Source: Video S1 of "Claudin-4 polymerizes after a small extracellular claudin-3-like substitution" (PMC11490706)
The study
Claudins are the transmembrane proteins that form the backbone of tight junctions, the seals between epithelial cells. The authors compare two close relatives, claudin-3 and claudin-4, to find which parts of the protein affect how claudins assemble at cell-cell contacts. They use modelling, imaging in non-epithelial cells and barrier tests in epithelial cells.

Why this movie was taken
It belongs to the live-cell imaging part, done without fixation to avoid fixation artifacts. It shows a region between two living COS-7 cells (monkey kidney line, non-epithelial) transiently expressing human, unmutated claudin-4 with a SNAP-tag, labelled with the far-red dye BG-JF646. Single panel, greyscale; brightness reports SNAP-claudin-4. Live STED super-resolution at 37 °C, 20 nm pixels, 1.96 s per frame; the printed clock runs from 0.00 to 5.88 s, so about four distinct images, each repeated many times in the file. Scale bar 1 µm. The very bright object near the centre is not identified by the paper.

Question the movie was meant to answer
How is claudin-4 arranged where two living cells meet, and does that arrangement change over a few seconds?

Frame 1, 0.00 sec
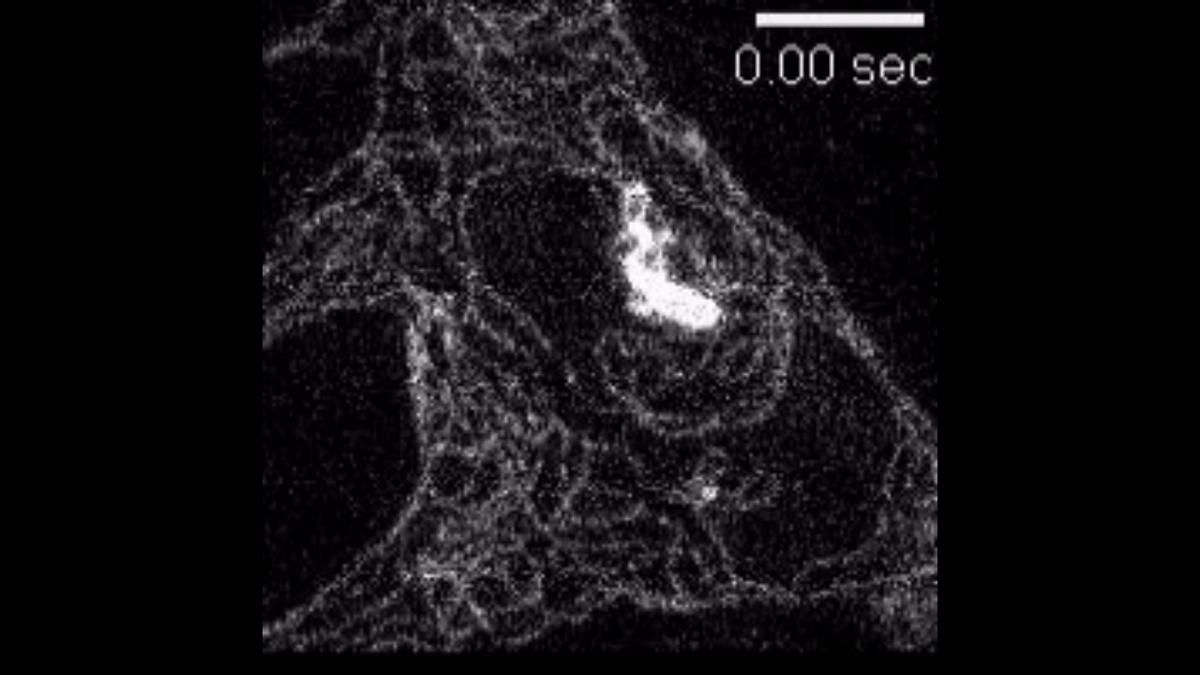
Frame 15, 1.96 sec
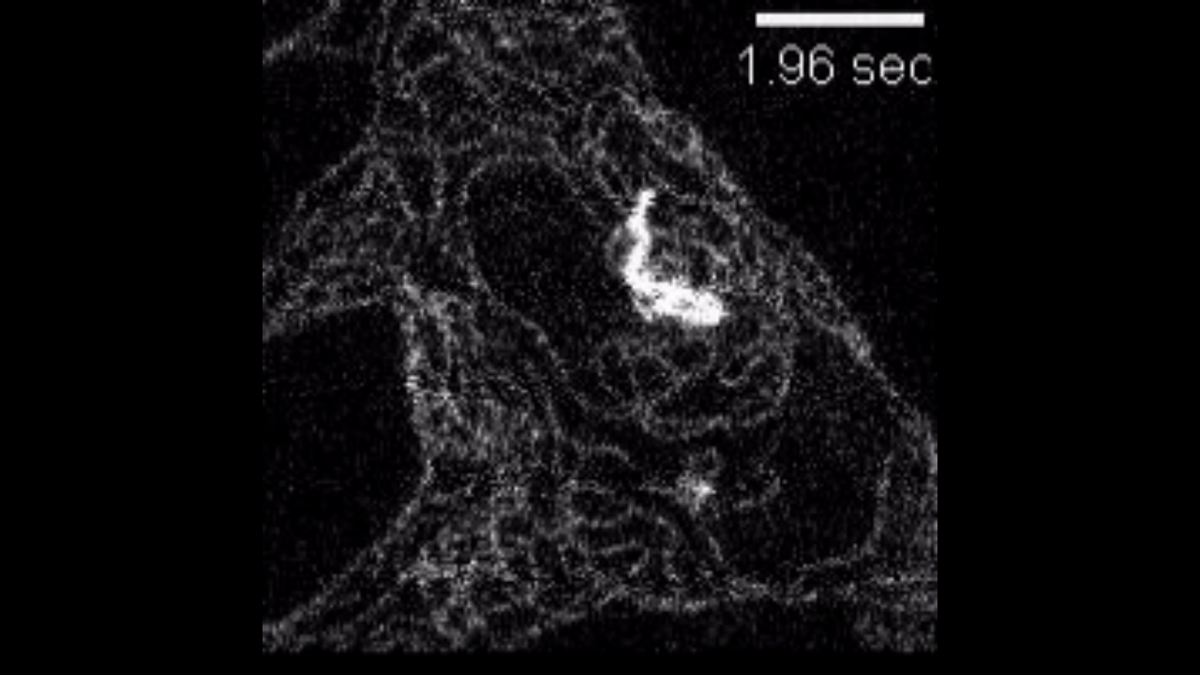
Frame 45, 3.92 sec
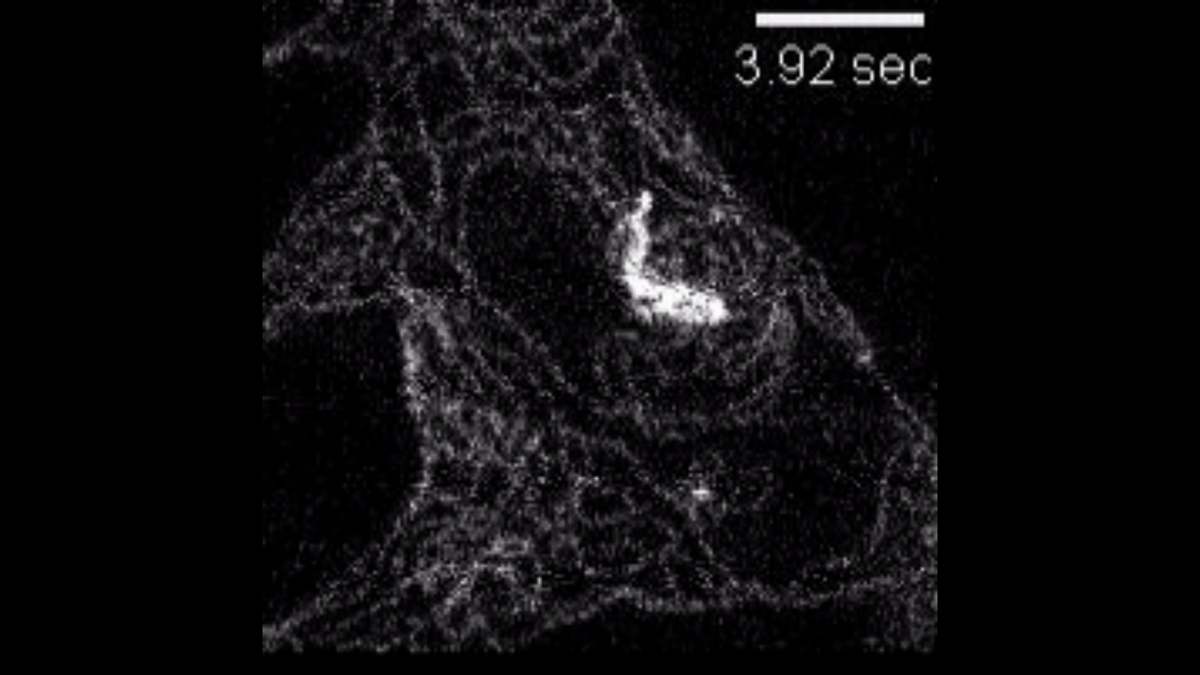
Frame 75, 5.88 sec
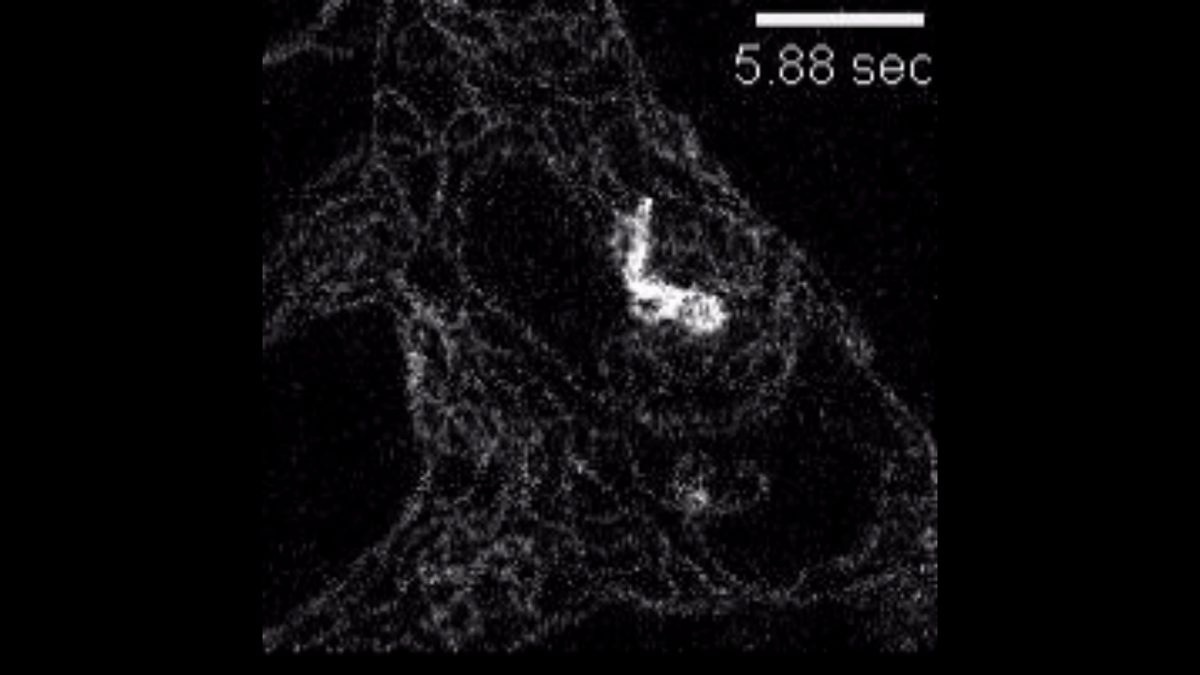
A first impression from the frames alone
Claudin-4 lies along persistent fine lines although earlier COS-7 work found it mostly uniform. The frames show claudin-4 along lines about 60 nm wide. Many outlines 0.2-0.4 µm across can be followed for 5.88 s with shifts of tens of nanometres. Earlier work cited in the notes found mostly uniform claudin-4 in COS-7 cells (PMC9411157) and no strands of claudin-4 alone in non-epithelial cells (PMC9246906). Free membrane proteins should blur such outlines within one frame, so something holds the pattern. It could be loose claudin-4 polymers that fixation or freeze-fracture misses, or stable folded membrane. A third option is endoplasmic reticulum, because JF646 SNAP ligands generally enter cells and would label newly made claudin-4 too; dense tubular networks in the cell periphery can look mesh-like.

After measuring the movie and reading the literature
Claudin-4 occasionally forms a lasting mesh in COS-7
In one pair of living cells claudin-4 lies along a net of fine lines, much of which keeps its pattern for six seconds, and the source paper already reports and counts this as the occasional meshwork that unmutated claudin-4 can form.

What the lines are made of is untested. No ER or membrane marker was imaged, there is one cell pair, and no second movie exists. What follows about the pattern is measured; what follows about its cause is inferred.

The observation is right. Outside the bright central body, claudin-4 lies along lines with a median width of 53-57 nm, three to four times brighter than the membrane beside them. They close into outlines with a median diameter of about 0.3 µm.

Much of the pattern lasts, but not all of it. With drift corrected, 73-75% of line length is matched within 40 nm between neighbouring images, and 65% over 5.88 s, against about 40% for shifted controls. Far from the overlap edge the margin is smaller, 64% against 45%. Of 55 outlines in the first image, 34 still have a rim in the last and 32 have one in every image; random positions give 16-20%. The other 23 fail at least once, through bleaching, remodelling or both. Typical shifts of 18-27 nm remain after drift correction, so they are local movement or measurement noise.

The puzzle the first reader saw is answered in the paper. The authors write that claudin-4 is occasionally able to form meshworks in living cells, and cite this video. Figure 2A is the same field. They score 71 claudin-4 overlaps as 80% diffuse, 7% strands, 3% thin mesh and 10% dense mesh. The movie shows the minority, so it does not contradict 'mostly uniform'.

Polymerised claudin-4 is the best account of this contact, at about 80%. The ER rival, about 12%, has no marker against it, but the same labelling shows no net in the diffuse example, and a two-residue extracellular change raises meshworks to 57%. Folded membrane may explain the bright margins. Other evidence is divided: dog claudin-4 makes strands alone in knockout epithelial cells, while human claudin-4 fails to restore a barrier in such cells and forms no strands in U2OS cells.

Two points qualify the paper's own account. The earlier COS-7 paper had also found claudin-4 mostly uniform in living cells, so fixation alone need not explain the change; rarity might. And the Discussion still says claudin-4 in COS-7 does not polymerise on its own, at odds with Figure 2. The finding itself is published; only these measurements add to it.

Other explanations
1. Endoplasmic reticulum, labelled because the ligand enters cells: about 12%. For: reticular peripheral ER is seen by live STED in COS-7 (passages); no marker used. Against: no net in the diffuse example of the same construct; dependence on the extracellular mutation. Not excluded by the movie.
2. Folded membrane or edges of overlapping lamellae: about 6% for the whole mesh, though likely for the long bright margins and perhaps the central body. For: many lines are margins, and persistence above control is smaller in the interior. Against: interior lines still persist above every shifted control (64 v maximum 50%).
3. Co-polymerisation with native claudins of COS-7 as sole cause: about 2%. Claudin-4 enters claudin-3 strands and co-assembles with claudin-8; untested here.
4. Noise, repeated frames, drift or display scaling: below 1%. Comparisons use the four distinct images, drift corrected, with shifted or random controls.

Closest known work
PMC11490706 (source; opened): nearest. Same movie, same claim, with frequencies. Left as new: only the measurements of persistence, width and outline size from one movie.
PMC9411157 (opened, passages): same laboratory; 'mostly uniform and unstructured' SNAP-Cldn4 in fixed and also living COS-7; live claudin-3 strands. It asks for more live work on non-meshwork claudins. Differs: no mesh of claudin-4 alone.
PMC9246906 (opened, passages): five forms of claudin-4 fail to form strands in U2OS cells. Opposite result, other cell line, other or no tags.
PMC10721951 (opened, passages): dog claudin-4 alone reconstitutes freeze-fracture strands in epithelial knockout cells. Same capacity, other cell type and method.
PMC6742417 (opened, passages): live STED of peripheral ER in COS-7; bears on the ER rival.

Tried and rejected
First line script failed on a library option; rewritten. Outlines counted from the skeleton alone gave only ten, of median 0.19 µm, because gaps break the lines; this does not support 0.2-0.4 µm by itself and was replaced by a watershed test. That test's first control shifted masks by only 150 nm, which can land on rims; random positions gave nearly the same rate, 16-20%. Correlations in dark void regions do not test lines, since displaced positions score nearly as high. Drift as the cause of the 18-27 nm offsets: correcting it left them unchanged. Comparing the paper's stills with the same ridge measure could not be run, as figure files are not in the sandbox. A search for live claudin-2 strand repair found no paper dedicated to it.

